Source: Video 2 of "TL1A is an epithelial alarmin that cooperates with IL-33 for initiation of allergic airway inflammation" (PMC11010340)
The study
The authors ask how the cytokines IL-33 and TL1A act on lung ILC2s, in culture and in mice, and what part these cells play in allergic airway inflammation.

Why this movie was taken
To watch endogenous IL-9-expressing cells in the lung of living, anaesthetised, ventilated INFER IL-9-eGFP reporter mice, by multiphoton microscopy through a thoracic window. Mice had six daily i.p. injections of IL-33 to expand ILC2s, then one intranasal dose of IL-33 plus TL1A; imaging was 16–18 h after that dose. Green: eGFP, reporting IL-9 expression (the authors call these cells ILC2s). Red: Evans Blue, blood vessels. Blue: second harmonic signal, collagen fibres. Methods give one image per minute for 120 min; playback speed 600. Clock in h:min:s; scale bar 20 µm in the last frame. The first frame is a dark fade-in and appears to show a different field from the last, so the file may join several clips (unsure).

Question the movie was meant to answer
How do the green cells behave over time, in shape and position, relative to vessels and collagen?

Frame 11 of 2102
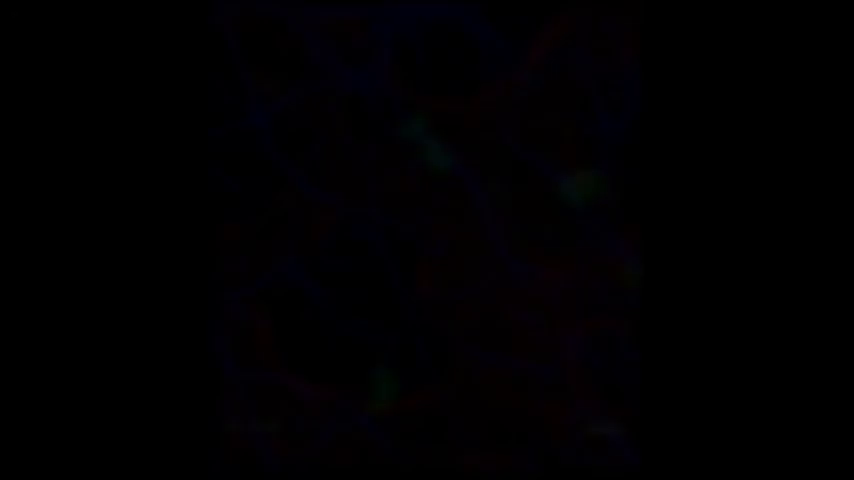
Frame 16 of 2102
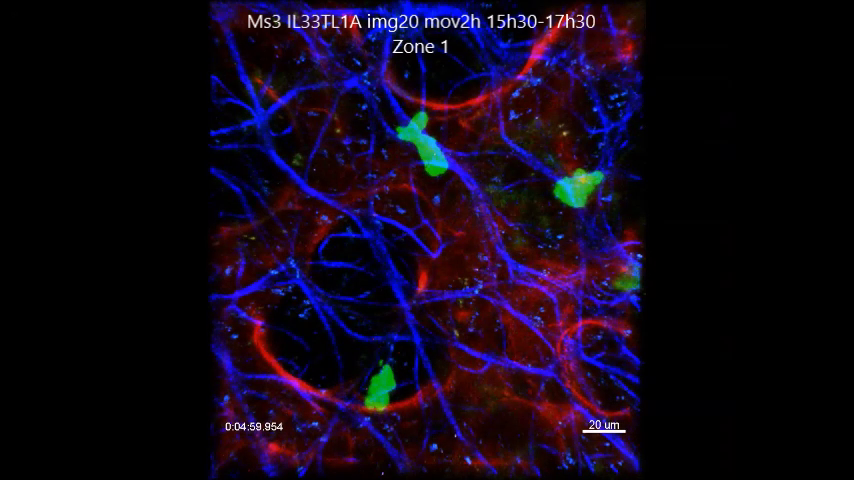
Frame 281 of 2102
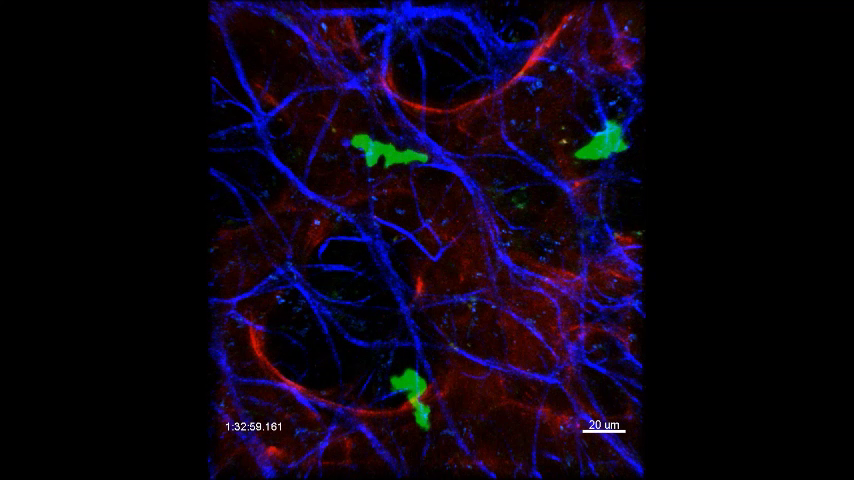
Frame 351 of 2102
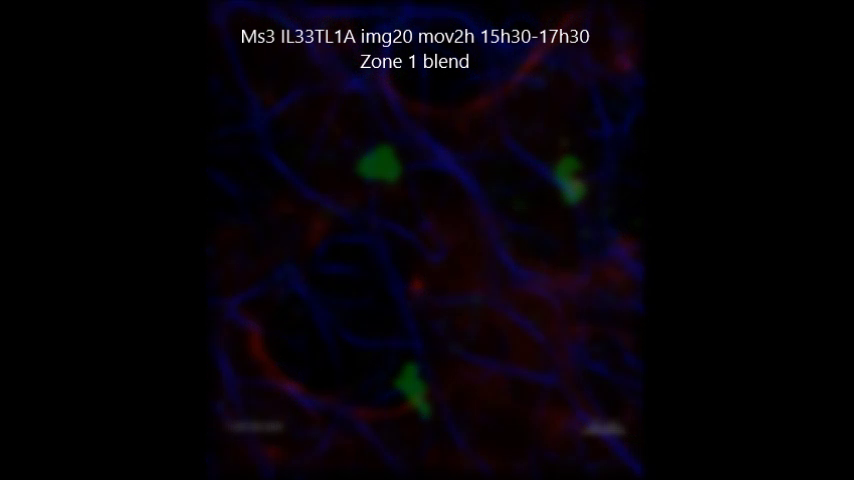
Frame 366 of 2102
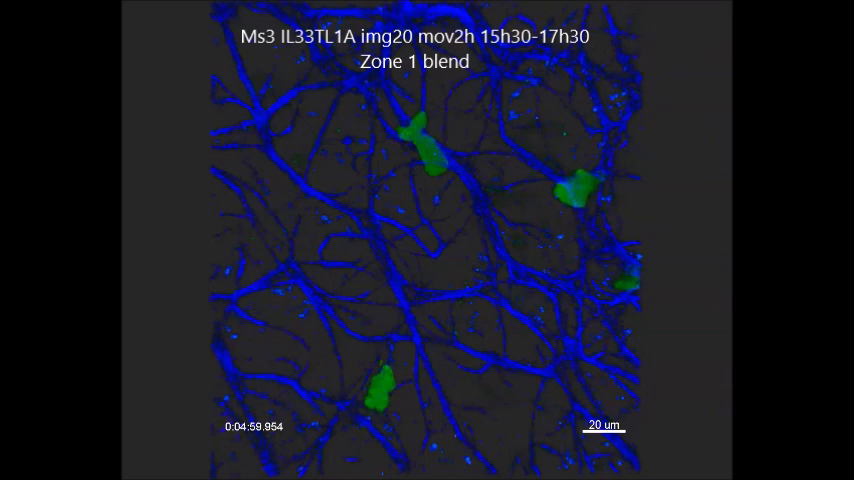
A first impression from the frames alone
One IL-9-expressing cell keeps touching, leaves and returns to the same Evans Blue-bright spot. Seen: a small Evans Blue-bright spot stays fixed at the fibre junction. The cell overlaps it or touches it in projection at about 0:05, 0:22, 0:42, 1:02 and 1:22. At about 1:33 the cell lies roughly 10 µm away and the spot is uncovered. By 1:42 one tip is back at the spot, and at the end (about 1:56) the cell is bent over it. The notes mention only the late stall there. Inference: the wandering may be organised around one site, such as a capillary turn, a local leak or an Evans Blue-loaded phagocyte that presents a cue. The movie otherwise gives only weak evidence for a relation to vessels, so this is its best lead. Overlap in projection does not prove contact.

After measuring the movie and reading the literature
Lung immune cell loiters beside one dye-bright spot
One IL-9-reporting cell in a living mouse lung keeps its edge beside a small dye-bright spot, wanders about 13 µm off and comes back, but only 1 of 6 tracked cells does this, so confined wandering past a bystander is likelier than attraction to the spot.

What this movie cannot settle comes first: there are no z-stacks, no label for the spot, and only six tracked cells from one mouse. The cause of the behaviour is untested.

The behaviour itself is real in one cell. After correcting about 2 µm of drift, I measured the distance from the cell's edge to the spot in 84 frames. The cell covers the spot in projection early on, then stays within about 3 µm until about 1:25, leaves to 13 µm, touches again at 1:42, backs off 4-5 µm and ends over it. The spot is as bright with the cell away, so it is not green light leaking into red. A second rendering without the red channel gives the same distances, which matters because the first dims red beneath cells.

Does the spot organise the wandering? The evidence is divided. Against it, returning is ordinary: the spot has two returns, as does the median position in this cell's range. Contact time is not clearly raised: median 82nd percentile across the spot's pixels, with some as high as the 99th, and 34th at its peak in the other rendering. All six cells have a point their outline crosses in 42-63% of frames, but in only one of six is that the brightest red point. That comparison is imperfect, because at least two of the other cells had no truly bright red spot within reach. A rough test in Video 4 found no such preference in four cells, with large drift.

For it, this cell's outline, rather than its body, favours the spot: about the 99th percentile in both renderings. When I kept the cell's path but time-shifted its shapes, none of 68 shuffles reached the observed value. Shape and place are therefore linked here. Two neighbouring cells also exceed this null at their own hotspots, which are not the brightest red points, so the link may be a general feature of crawling cells or of tissue corners. A random position would fall near such a hotspot about 3% of the time, or roughly 18% for at least one of six cells, and the spot was picked after the behaviour was noticed.

I favour confined wandering beside a bystander, perhaps a vessel segment (65%); an obstacle or pivot is next (20%), attraction 10%.

The paper describes amoeboid movement along collagen, and Fig. 5 L shows stills of this field without tracks; I found no mention of revisiting. Back-and-forth confinement is known for T cells in inflamed lung (PMC5647329). What is left as new is a single cell beside a single spot.

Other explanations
1. The spot or fibre junction is an obstacle or pivot the cell folds around, about 20%. For: notch in the coverage map in both renderings; shape-place coupling; cell flattened on the thick fibre at frames 313-345. Against: covers the spot at frames 17-57; depth unknown; outline does not follow collagen in the six cells (rho -0.42 to 0.10); effect strongest in the middle third (percentile 92, 99, 55).
2. The spot attracts the cell (vessel turn, leak, dye-loaded phagocyte), about 10%. For: return after 13 µm, outline preference. Against: 1 of 6 cells, contact time not clearly raised, identity unknown. The five other cells are an imperfect control: the brightest red in their core ranges was 4, 16, 42, 69 and 83 against 134 here, so at least two had no real bright spot to meet.
3. Cell and spot at different depths, or display artefact, about 5%. Against the artefact: red-free clip reproduces it. Depth remains open.

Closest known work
Nearest opened: PMC5647329 (passages). CD8 T cells in LPS-inflamed mouse lung switch between confined and straight motion, some moving back-and-forth for tens of minutes, with vasculature guiding straight motion. Same: confined back-and-forth lymphocyte motion in lung. Differs: T cells, no fixed dye-bright spot. Left as new: one IL-9-reporting cell whose edge stays beside one such spot.
PMC11010340 (source, passages opened): same cells, amoeboid motion along collagen.
PMC8415880 (passages opened): ILC2s in gut and lymphoid tissue; cites about 3 µm/min in lung explants. Differs in tissue and question.
Puttur et al. 2019 (lung ILC2 exploratory movement): not found in the search, not opened; known as cited in a check.

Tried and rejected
Bleed-through: spot equally bright without the cell. Drift: corrected, pattern persists. Red suppressing green at the spot: plausible, rejected by the red-free clip. Percentile against the whole footprint (99.8): dropped as an unfair null. Collagen as a general hotspot cause: no consistent correlation. V4 test: rim percentiles 0.39, 0.76, 0.32, 0.06 at the brightest vessel pixel for 4 cells; a fifth track failed, and large estimated drift (to 47 half-size px) makes it weak. My first report gave contact as at most the 88th percentile; a check had 96th, now included. Percentiles are descriptive because positions are correlated, and the spot was chosen after the behaviour was noticed. Shuffles are not independent.

